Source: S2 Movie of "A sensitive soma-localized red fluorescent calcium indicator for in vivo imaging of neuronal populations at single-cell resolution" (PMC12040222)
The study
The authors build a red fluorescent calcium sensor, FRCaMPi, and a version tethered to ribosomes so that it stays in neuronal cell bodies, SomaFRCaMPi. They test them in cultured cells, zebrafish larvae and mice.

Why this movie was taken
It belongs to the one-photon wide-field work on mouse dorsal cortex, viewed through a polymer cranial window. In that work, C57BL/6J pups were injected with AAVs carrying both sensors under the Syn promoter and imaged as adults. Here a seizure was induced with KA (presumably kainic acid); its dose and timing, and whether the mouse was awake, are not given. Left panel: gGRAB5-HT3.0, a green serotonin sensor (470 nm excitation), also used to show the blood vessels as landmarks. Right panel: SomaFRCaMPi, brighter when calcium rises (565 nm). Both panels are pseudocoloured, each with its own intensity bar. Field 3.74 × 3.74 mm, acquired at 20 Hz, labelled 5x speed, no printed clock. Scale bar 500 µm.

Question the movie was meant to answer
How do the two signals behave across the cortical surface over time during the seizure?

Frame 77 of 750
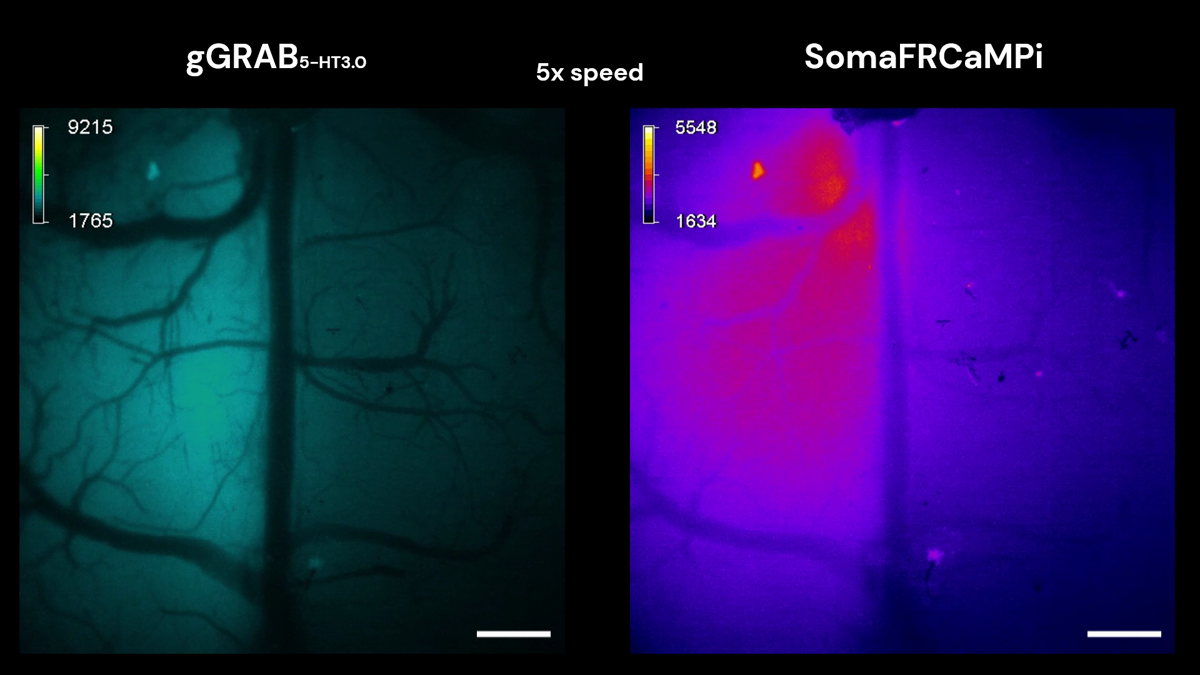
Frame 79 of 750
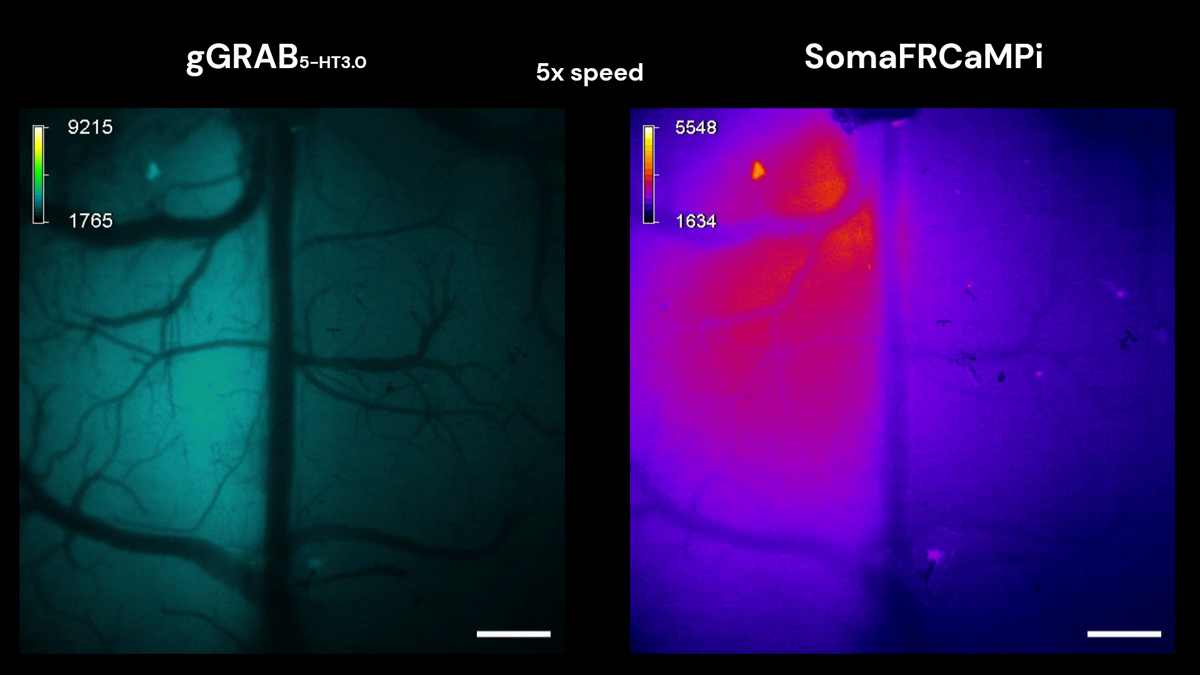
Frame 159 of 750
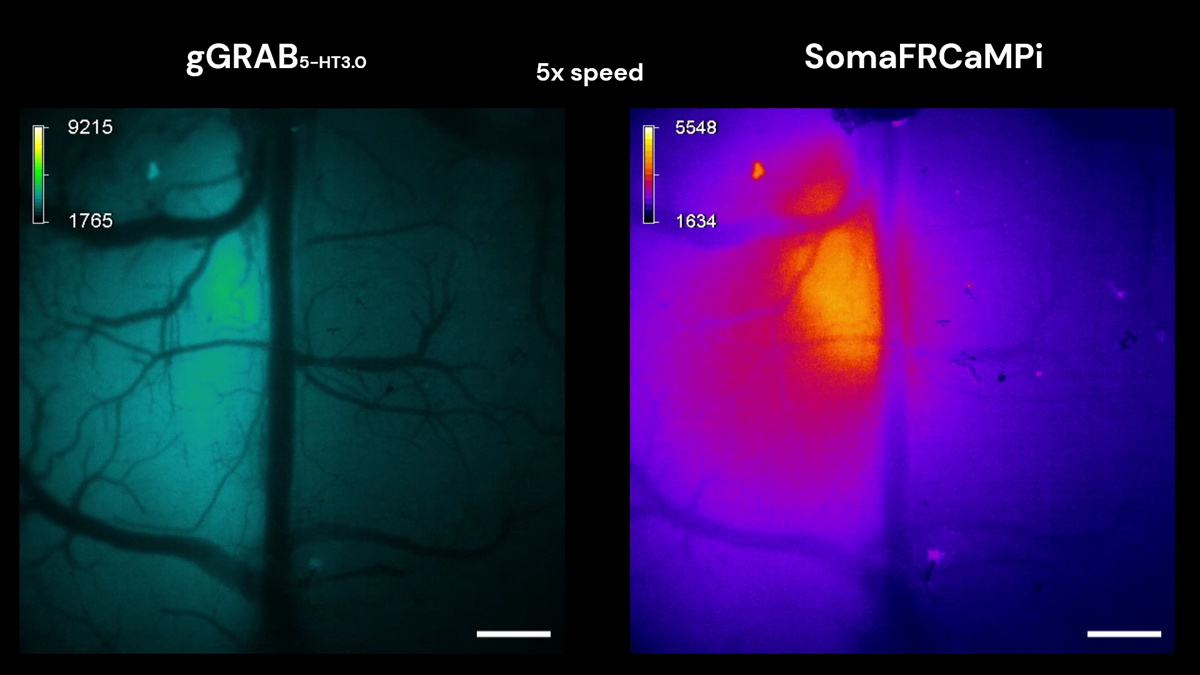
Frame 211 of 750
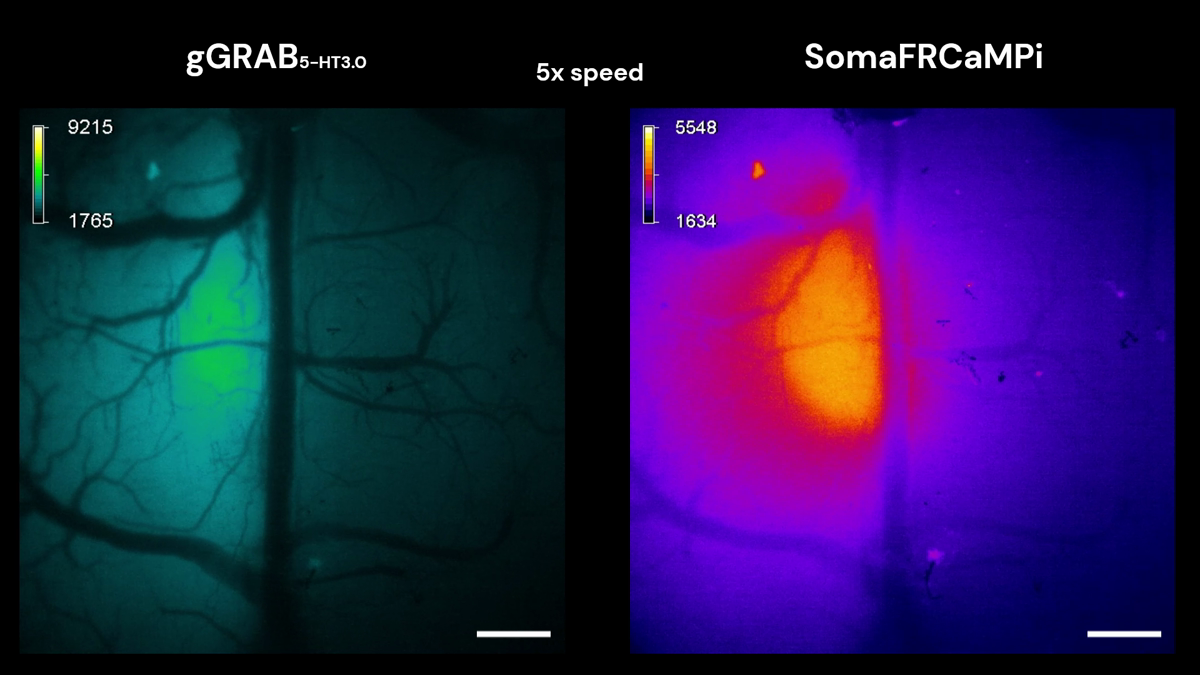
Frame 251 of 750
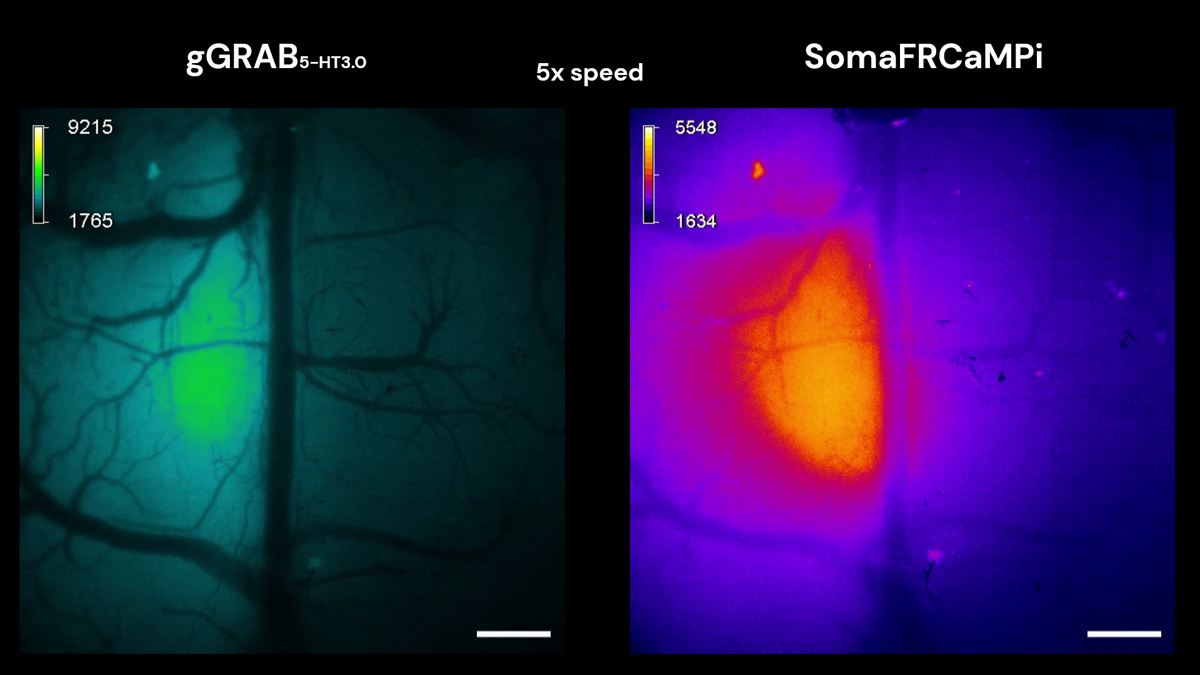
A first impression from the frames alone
One slow, self-propagating calcium wave, probably a spreading depolarization, travels through the epileptic cortex. Seen: a curved SomaFRCaMPi front moves contiguously along the sinus and laterally. It reappears beyond the second large vein, does not cross the sinus as a strong signal, and leaves tissue that recovers mainly in the order it was recruited. Inference: the front shape, the long high-calcium phase and a speed of about 2 to 3 mm per minute on an assumed 20 to 30 fps playback fit spreading depolarization better than synaptic spread. Slow ictal spread is not excluded, and the speed depends on the unstated playback rate. The background mentions only a seizure, so a distinct second phenomenon in the same field matters.

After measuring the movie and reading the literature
A slow calcium wave creeps along seizing cortex
In one movie of one mouse given a seizure-inducing drug, a single calcium wave crept along one side of the cortical midline, probably about ten times more slowly than a published cortical seizure front, with a serotonin-sensor rise just behind it; this fits the already known "spreading depolarization" of seizures, but the electrical recording that would prove it was not made.

The tests that would identify this wave, DC potential, potassium, fast field recording and receptor block, were not made and cannot be run on the movie. The one proxy available, silence behind the front, came out mostly against spreading depolarization. What follows concerns one wave in one mouse.

Seen. After undoing the colour map, a single calcium front crosses the medial cortex of the left-hand hemisphere. It starts beyond the first large vein near frame 40, runs beside the sagittal sinus and is found past the second large vein near frame 390. Distance against arrival is a straight line in 5 of 5 columns, 8.9-9.5 um per frame. Each point stays high for about 130-160 frames and recovers in the order recruited. The strong signal remains on one side; a faint strip across the sinus peaks roughly in step, which scattered light would explain but which could be weak recruitment. The observation is confirmed.

Inferred. The time scale is uncertain. At 20-30 frames per second the speed is 2.3-3.5 mm/min. Brief discharges decay with a median tau of 2.2 frames; against the paper's 0.75 s decay time this suggests slower playback still, about 1.7 mm/min. Either way the front is far slower than the 0.48 mm/s of a widefield seizure study, and nearer the 68 um/s terminal wave seen by two-photon imaging and the 2.2 mm/min of seizure-linked depolarizations. The low estimate lies below those values.

Against. Following of lateral discharges falls separably during the plateau at 2 of 6 sites, marginally at 2 more, and remains separably low afterwards at 1 of 6; at one site it rises. Saturation could cause the fall and scattered light could mask a larger one. Vessel narrowing is inconsistent: two segments on the path narrow 8-12% but the others show no clear change at arrival. I therefore put spreading depolarization at 65% and a slow ictal front at 27%.

The green sensor rises 14-24 frames after calcium at 6 of 6 sites and outlasts it, so simple bleed-through is unlikely; whether it is serotonin alone is untested.

The source paper uses the movie only to show vessels and expression; Fig 7, S11 Fig, the widefield Methods, S1 Text and the reviewer response contain no seizure analysis that I could find. PMC10809036 is the nearest paper opened. What remains is a kainate example with a large-field arrival map and a second sensor, and a 2024 GRAB 5-HT paper, recalled but not opened, may already show that.

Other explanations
1. Slow ictal front with sustained discharge (about 27%). For: tissue is not clearly silenced; the kept frames cannot show fast firing; a faint contralateral strip moves in step. Against: one widefield study of awake mice found 0.48 mm/s, 6-11 Hz oscillations and homotopic spread, roughly ten times faster (about four times faster even if playback were 60 fps). That study used another drug and area, so slower fronts are possible.
2. Deep or hippocampal wave seen as blurred light (about 4%). Against: sharp posterior edge and 1.5-fold brightness.
3. Haemodynamic, bleaching, focus or display artefact (about 2%). Against: large local travelling red rise that returns to baseline; green has a different delay and decay.
4. Non-neuronal calcium wave (about 2%). Against: Syn promoter; sensor in neurons in S11.
The green rise as simple bleed-through is unlikely: it lags at 6 of 6 sites and outlasts red. Serotonin versus pH or blood-volume effects on the sensor is not separable here.

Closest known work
Nearest opened: PMC10809036, two-photon calcium imaging of PTZ seizures in awake mouse cortex; in one example recording a terminal spreading wave at 68 um/s (purported cortical SD) against a 421 um/s seizure front. Same: slow calcium wave with seizure, similar speed. Differs: PTZ, small field, EEG, wave follows the ictal event. Left as new: only a KA case with a millimetre-scale arrival map and a lagging serotonin-sensor rise.
PMC10445687 (opened): seizure-SD complexes, about 2.2 mm/min, DC recording.
PMC13607438 (opened): seizures trigger SD; electrophysiology.
PMC5550430 (opened): widefield ictal spread at 0.48 mm/s; the contrast case.
PMC10884165, PMC13360997 (search abstracts only): SD often accompanies experimental seizures.
Lead from memory, not opened: Deng et al. 2024 Nature Methods (GRAB 5-HT sensors), seizure-induced serotonin waves following calcium and endocannabinoid waves. The id tried was not in the open collection. If recalled correctly, the two-sensor part is not new either.

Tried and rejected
Post-wave silence: separable at 1 of 6 sites after the plateau; confounded by scattered light and saturation. Vessel calibre: inverted green lookup failed on dark vessels through clipping; repeated on the raw green channel, inconsistent among vessels. Exact playback rate: original file not found; the decay clock is rough and reads slower than 20-30 fps. Claim of no contralateral partner dropped: a faint strip peaks roughly in step. Ten searches did not find the GRAB 5-HT seizure paper.

